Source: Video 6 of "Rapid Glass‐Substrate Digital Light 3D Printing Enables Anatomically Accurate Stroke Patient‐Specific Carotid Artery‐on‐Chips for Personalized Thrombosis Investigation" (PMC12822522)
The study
The authors make miniature PDMS copies of stroke patients' carotid arteries from CT angiography, line them with human umbilical vein endothelial cells, and perfuse them with human blood to study clotting.

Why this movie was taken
It compares two blood conditions in chips of patient #1-H. Citrated blood from healthy donors is recalcified with 2 mM (called normal) or 10 mM (called hypercoagulable) calcium just before perfusion at 37 °C for about 10 min. A title card announces the two conditions. Labelled panels show the patient's "thrombotic side" (left carotid, about 70% stenosis of the internal carotid) and "healthy side" (right carotid); these names refer to the patient's arteries. White: platelets (anti-CD41); magenta: fibrin (anti-fibrin antibody); green: endothelial cells (CD31). CCA, ICA and ECA are the common, internal and external carotid. Flow in the paper's matching figure runs bottom to top. Confocal imaging; printed clock apparently h:min:s; scale bar 200 µm. Whether the clock restarts for each condition is unsure.

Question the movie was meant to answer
Do platelets and fibrin accumulate on the vessel wall, where and when, and does this differ between calcium doses or sides?

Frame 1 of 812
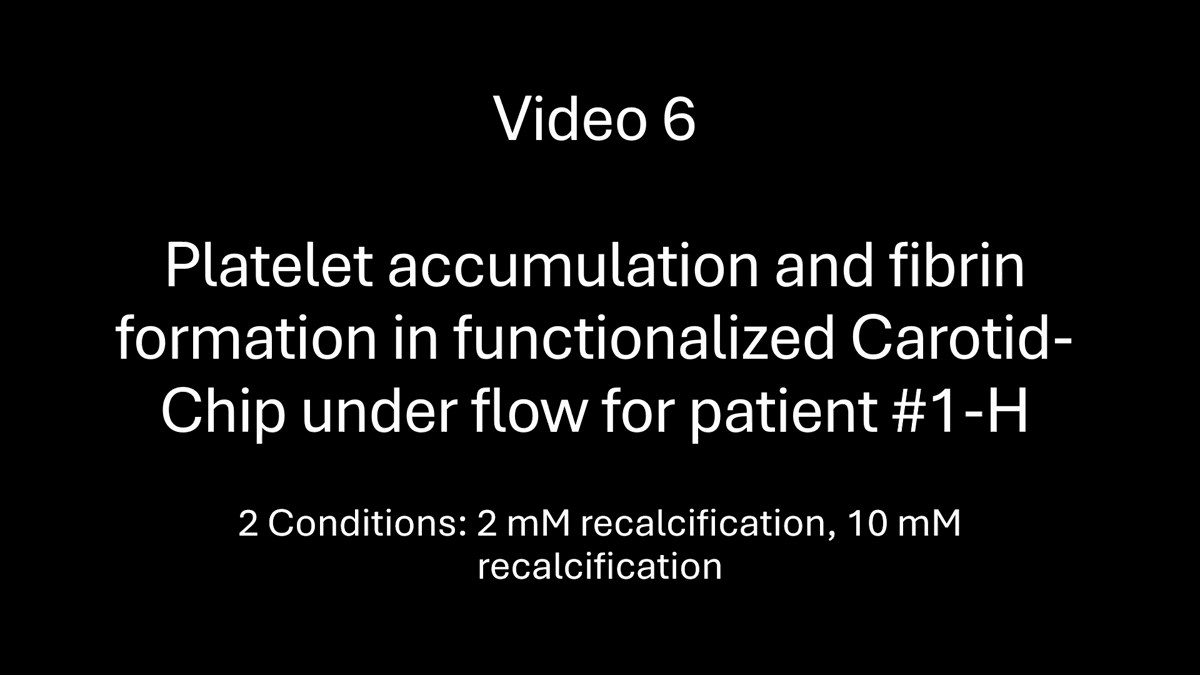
The system is a living endothelium lining a miniature carotid bifurcation, where the common carotid splits into internal and external branches, perfused with human blood. Intact endothelial cells, marked by CD31, normally keep blood fluid: they release nitric oxide and prostacyclin to quiet platelets, and carry thrombomodulin and heparan sulphate to restrain thrombin. Citrate has held the donor blood inactive by binding calcium. Recalcification lets clotting factors dock on phosphatidylserine-bearing membranes and generate thrombin, which activates platelets and turns fibrinogen into fibrin. CD41 is an integrin subunit present on resting and activated platelets alike, so its signal will report where platelets gather, not their activation by itself.

The experiment varies two things: calcium (2 or 10 mM added) and vessel shape. Because the blood comes from healthy donors, side differences would point mainly to geometry or to the state of the lining. From other work, a stenosis raises shear, which stretches von Willebrand factor to capture platelets, while slower recirculating flow beyond it can retain thrombin and favour fibrin; whether either happens here is open.

This frame only announces the two calcium conditions. No vessel, platelets or fibrin are visible yet, so it gives no baseline for the lining or for clotting.

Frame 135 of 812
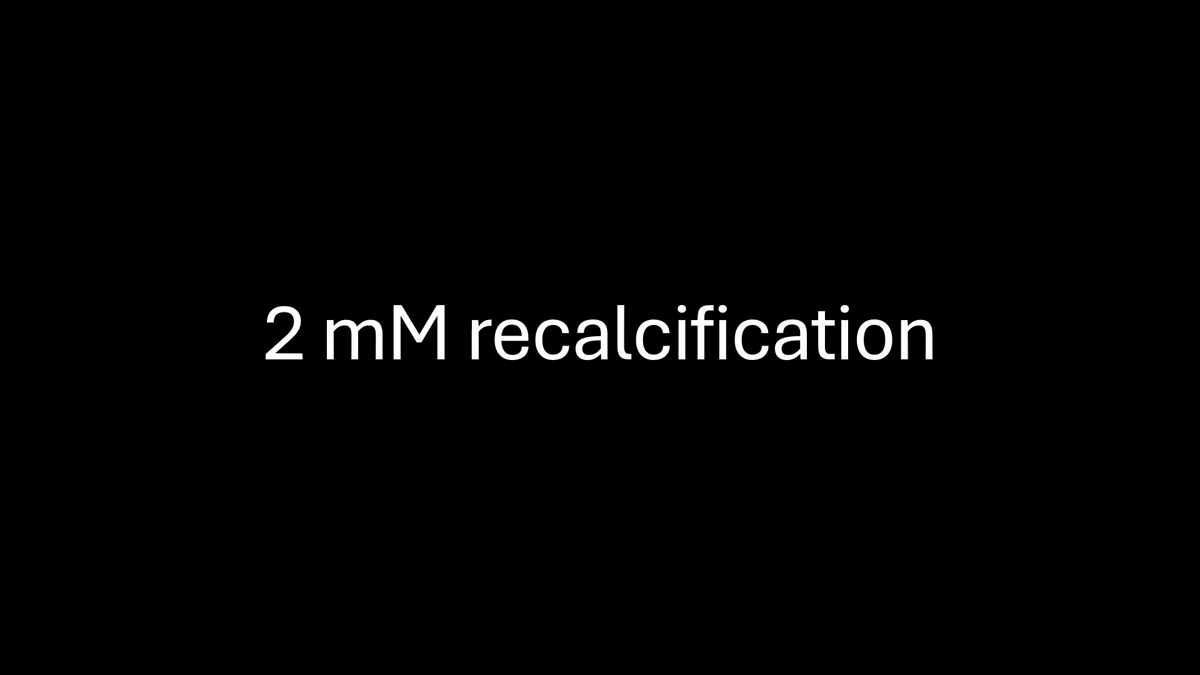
The blood coming next is the lower-calcium condition, which the authors call normal; no vessel, platelets or fibrin have appeared yet, so nothing can be said about clotting.

The 2 mM is calcium added, not calcium free. Citrate typically remains in excess at this dose and probably still binds much of it, so clotting factors may assemble slowly on membranes and thrombin may build up late. Platelets depend on this less: from other work, GPIb can catch von Willebrand factor with little free calcium, although the integrin that contains CD41 needs divalent cations to bind fibrinogen and link platelets together. Platelet signal with little fibrin would therefore fit weak thrombin generation, whereas early fibrin would suggest a strong local trigger, such as damaged lining or tissue factor.

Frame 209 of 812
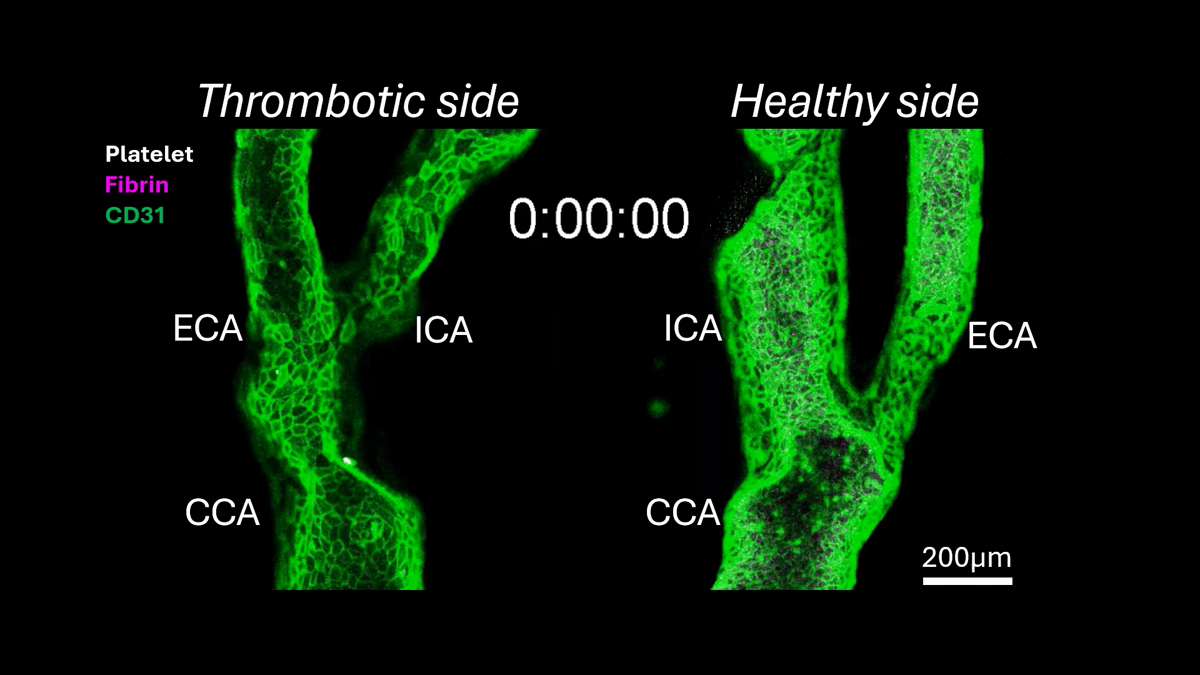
At the clock's zero, a nearly continuous endothelium lines both bifurcations and there is no sizeable clot. CD31 outlines the cells where neighbours bind each other, a barrier that should keep blood from the thrombogenic matrix and plastic beneath. Most cells are cobblestone-shaped rather than clearly aligned with flow, which probably means they have had little sustained shear; in other work alignment takes many hours.

The linings do not look equal. On the healthy side, CD31 dims to scattered bright spots in the distal common carotid, below the branch point. Faint cell outlines still run through part of this patch, so the wall there probably lies farther from focus, though some cells could be missing or damaged.

On the thrombotic side, one compact CD41 spot sits at the outer edge of the CD31-marked wall where the common carotid narrows, and a tinier one lies below the external carotid; each may be a small early platelet cluster or trapped debris. The healthy side's fine platelet and faint fibrin speckle is diffuse and partly extends outside the vessel, so it is probably background or passing blood, and serves as the baseline.

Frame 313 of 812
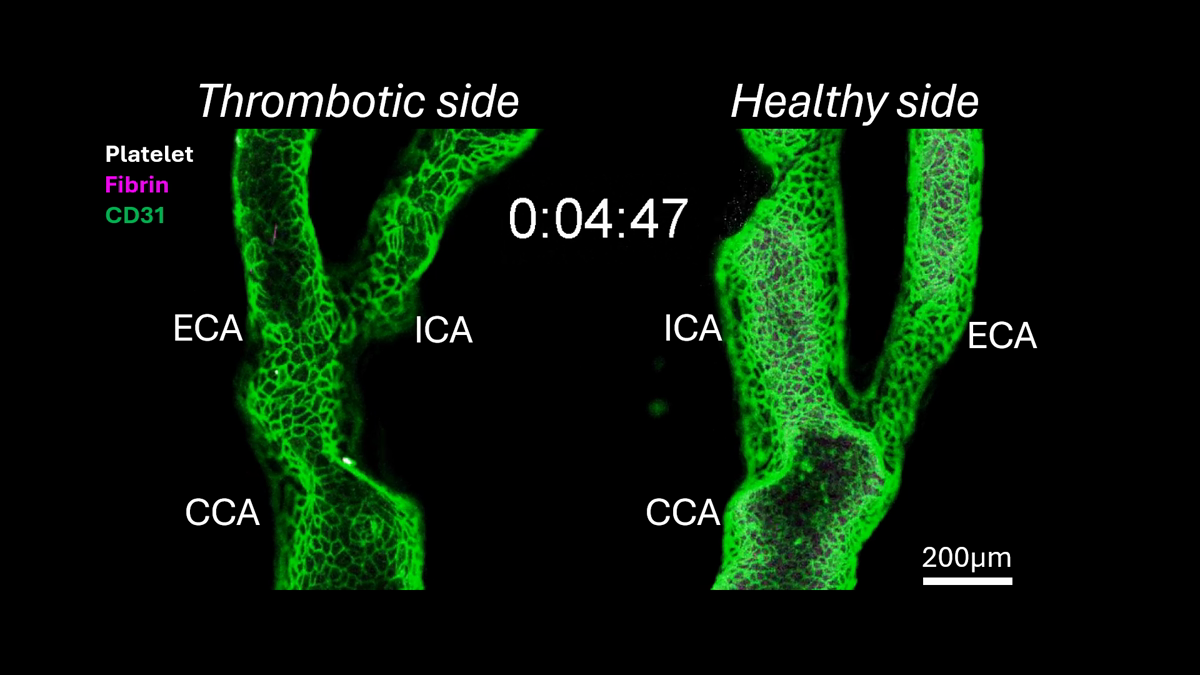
Nearly five minutes into low-calcium perfusion, about half the planned run, the endothelium is still holding off thrombosis on both sides; the clock skips from 0:00 to 1:05, so the first minute is unseen. The compact CD41 spot where the thrombotic side's common carotid narrows keeps its place and size, as does the tinier one below the external carotid. A growing thrombus would recruit more platelets through ADP, thromboxane and thrombin, so these are probably stalled clusters or trapped debris.

A mixed platelet-fibrin clump, roughly 50 µm long, touches the wall below the branch point at 2:23 and is gone by 2:30. Thin fibrin strands also flash by: in the common carotid at 1:05, near the flow divider at 3:03 and now in the external carotid. Most are probably passing fragments, so the blood already carries a little fibrin, perhaps formed upstream, that these walls do not keep.

On the healthy side, fine speckle persists without clumps or fibres. The common carotid patch with dim CD31 gathers no visible clot either, which fits weak thrombin generation or a lining that is present but poorly focused. Stenosis geometry alone has not yet triggered sustained clotting.

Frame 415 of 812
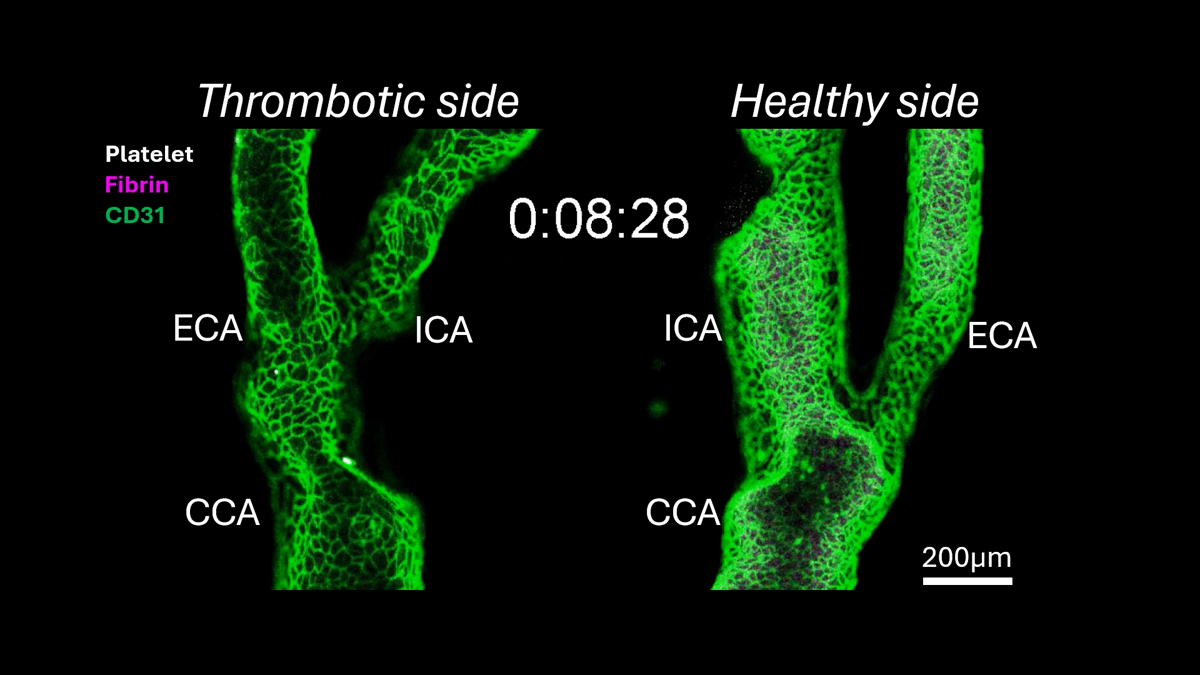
By 8:28, late in the low-calcium run, the blood in both vessels still shows no sustained clotting. The thrombotic side's fibrin streak in the external carotid is gone, and another thin strand in the internal carotid near 6:31 is equally brief, which supports passing or weakly held strands rather than fibres anchored to the wall. The two CD41 spots keep their places and sizes, so they are not recruiting visible numbers of platelets. On the healthy side, the fibrin and platelet speckle only flickers, and the common carotid patch with dim CD31 still collects no clot.

The endothelial cells also hold their junctions, with no new gaps. In other work, thrombin acting on PAR1 makes endothelial cells contract and part, so the intact outlines fit low thrombin at the wall, though they do not measure it. Citrate-limited coagulation and endothelial restraint could each explain this calm, and this condition alone cannot separate them; the higher-calcium run will test the first.

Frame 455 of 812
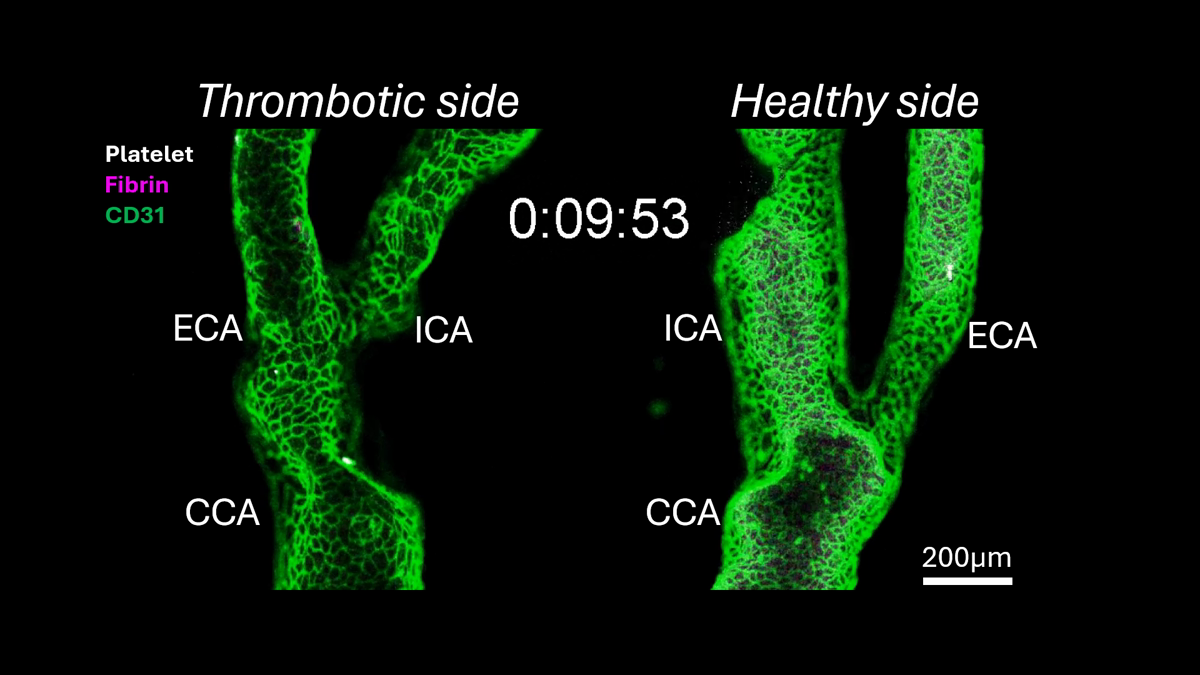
Near the end of the low-calcium run, platelets begin to build a small deposit in the healthy side's external carotid. A CD41-positive cluster above the branch point is barely detectable at 9:14 and then enlarges in place at nearly every time point through 9:53. Starting from almost nothing and growing step by step fits recruitment onto the wall better than the lodging of a clump from upstream.

The cluster sits on a CD31-outlined lining, so a visible gap is not required. Von Willebrand factor released by activated endothelial cells could be the tether, though it is not labelled. The fine speckle in the healthy internal carotid thins slightly after about 9:00, from fewer passing platelets, changed flow or focus.

On the thrombotic side, a faint fibrin strand shows in the external carotid at 9:21, and a small mixed platelet-fibrin speck lies farther downstream at 9:53, possibly another passing fragment. The older CD41 spots and the cell junctions are unchanged. Clotting is therefore strongly restrained, not absent, and shows no preference for the stenosed side.

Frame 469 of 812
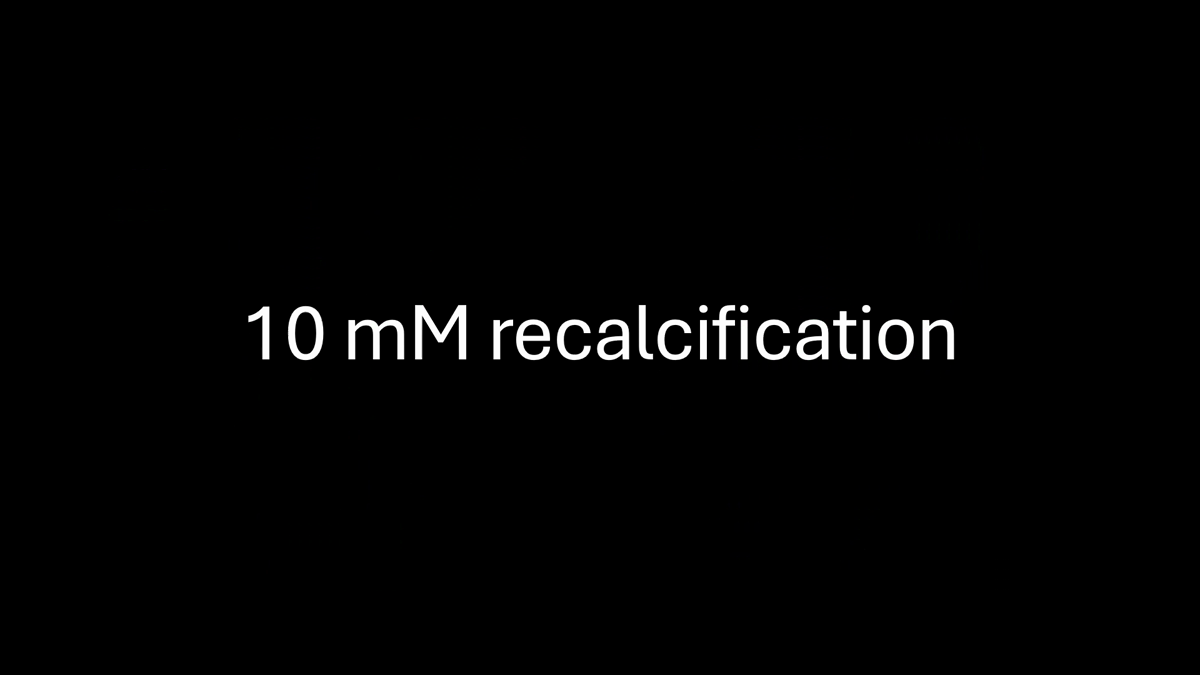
The low-calcium run ends with the endothelium still keeping both vessels open and free of sizeable clot. The exception is the healthy side's external carotid, where the CD41-positive cluster is still enlarging at 10:06, nearly a minute after it first became detectable. It covers only about 300 µm² and gathers no visible fibrin, so this looks like slow platelet adhesion with little thrombin. Whether it would have gone on growing is unknown, because imaging stops. The mixed speck in the thrombotic side's external carotid is gone by 10:00, so it was passing or weakly held.

The next blood receives 10 mM calcium. With typical citrate doses, that brings free calcium much nearer the physiological range, so the authors' "hypercoagulable" label is relative to the 2 mM run. Coagulation complexes should assemble faster on phosphatidylserine-bearing membranes, and thrombin could then feed back through factors V, VIII and XI. If citrate was the main restraint, fibrin should join platelets early; if endothelial restraint dominates, the walls should stay mostly clear. No high-calcium vessel is visible yet, so its starting lining and deposits are unknown.

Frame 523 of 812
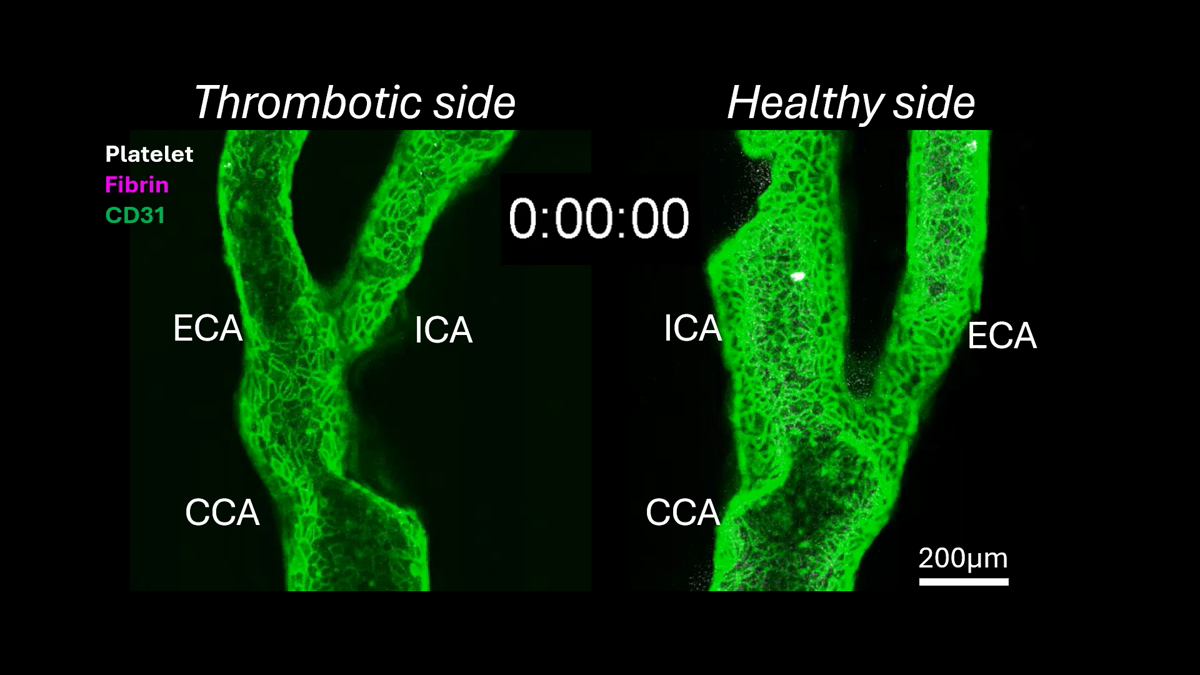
As the 10 mM calcium run begins with its clock reset to zero, a largely continuous endothelium lines both bifurcations and no vessel holds a sizeable clot. The cells form an entirely different CD31 network from that of the low-calcium run, and the CD41 spot on the thrombotic side's narrowed common carotid is absent. This is therefore a separate lining, almost certainly another chip, so the two runs differ in their cells as well as in calcium.

The healthy side already carries a compact, bright CD41 cluster in its internal carotid and a smaller one at the edge of the distal external carotid. Either platelets clumped before imaging began, perhaps soon after recalcification, or this is trapped material; only later growth can show that it is an active thrombus. Neither has visible fibrin, so there is no sign yet of strong thrombin output.

The healthy common carotid dims in the same place in both linings, which points to a wall out of focus rather than lost cells. One difference may matter more: CD41 speckle fills a rim beyond the CD31 edge at the healthy side's flow divider, where the first chip had almost none. Blood may reach an uncovered surface there.

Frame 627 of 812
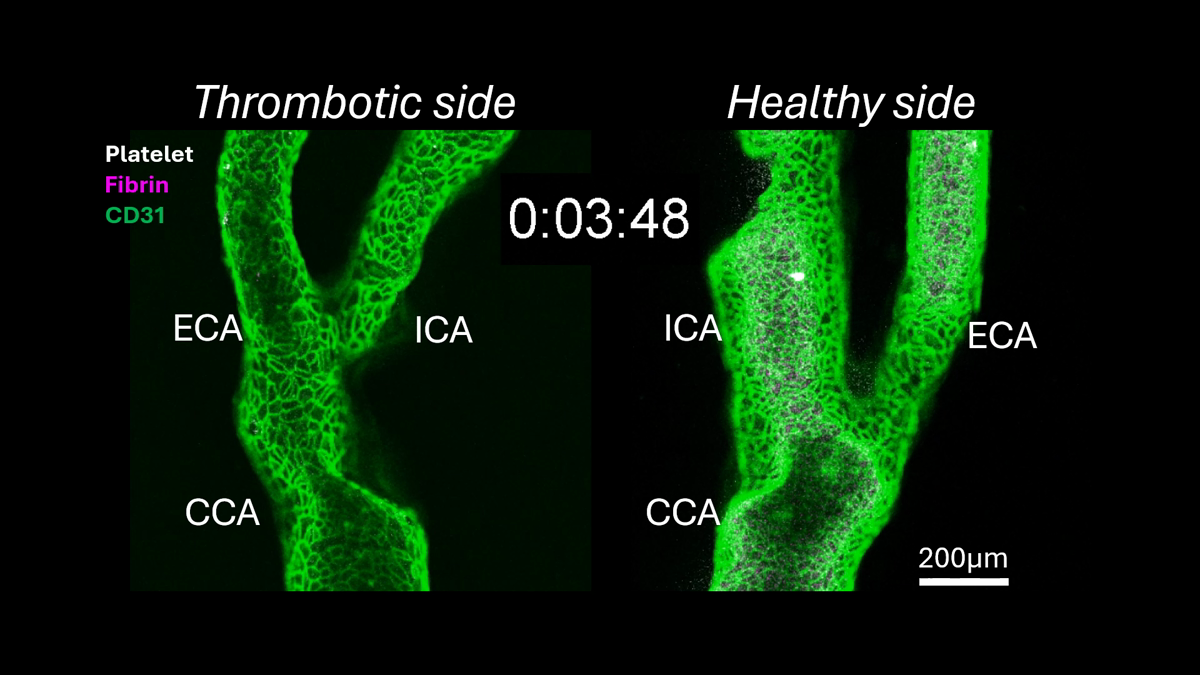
Higher calcium lets platelets build an aggregate quickly, but it does not hold. In the thrombotic side's external carotid, a CD41-positive cluster appears along the outer wall by 0:46 and enlarges to about 1,500 µm² by 1:38, with smaller clusters downstream. Between 1:44 and 1:51 it vanishes, leaving a downstream remnant that shrinks through 3:48. Growth in place implies recruitment, probably through ADP, thromboxane and integrin-fibrinogen bridges, and so abrupt a loss suggests embolization. Simulations also predict that von Willebrand factor-platelet aggregates lift off the wall once large enough (PMC12687593). Visible fibrin is absent, so the cluster may have lacked reinforcement.

On the outer wall of the common carotid, just below the branch, platelets begin to speckle a CD31-poor spot about 20 µm across at 1:44 and stay there in small numbers. It may be a gap that exposes matrix, or a cell with little CD31.

Thin fibrin strands at 2:36 and 3:09 do not persist, so they are probably passing.

On the healthy side, the internal carotid cluster barely changes and still looks inactive or trapped. Platelet speckle trebles within the vessel by 0:46, then levels off. Circulating or thinly adherent platelets probably contribute, though a focus shift could too.

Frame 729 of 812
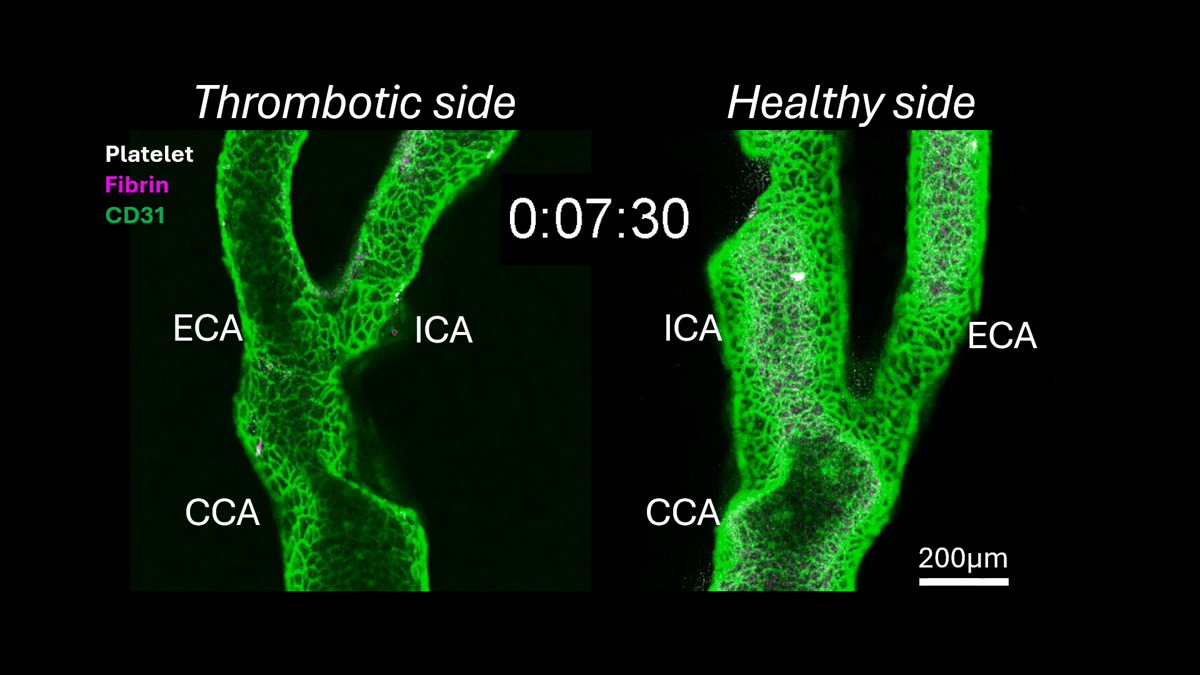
After a quiet lag, platelets and then fibrin begin collecting at several sites on the thrombotic side, as expected if thrombin is starting to overcome local restraint. A CD41-positive cluster appears on the internal carotid's outer wall near its origin by 4:27 and persists, slightly larger, through 7:30. Sparse platelets reach the distal internal carotid by 6:57. By 7:30 platelets line the flow divider and the wall just below the branch, while fibrin joins them along the internal carotid's inner wall, farther downstream and in a compact clump on the outer wall below the branch.

The CD31 network stays largely continuous at most of these sites, so gross denudation is not needed; activated endothelium or agonists carried from upstream could contribute. The exception is the CD31-poor spot on the common carotid's outer wall, which keeps its few platelets throughout without growing. A small gap alone is therefore a weak trigger at this stage. Deposition at the flow divider, usually a high-shear site, argues against stagnation alone. The latest deposits have yet to prove stable.

The healthy side's bright cluster barely changes, and its platelet speckle is steady, so the two sides are now diverging.

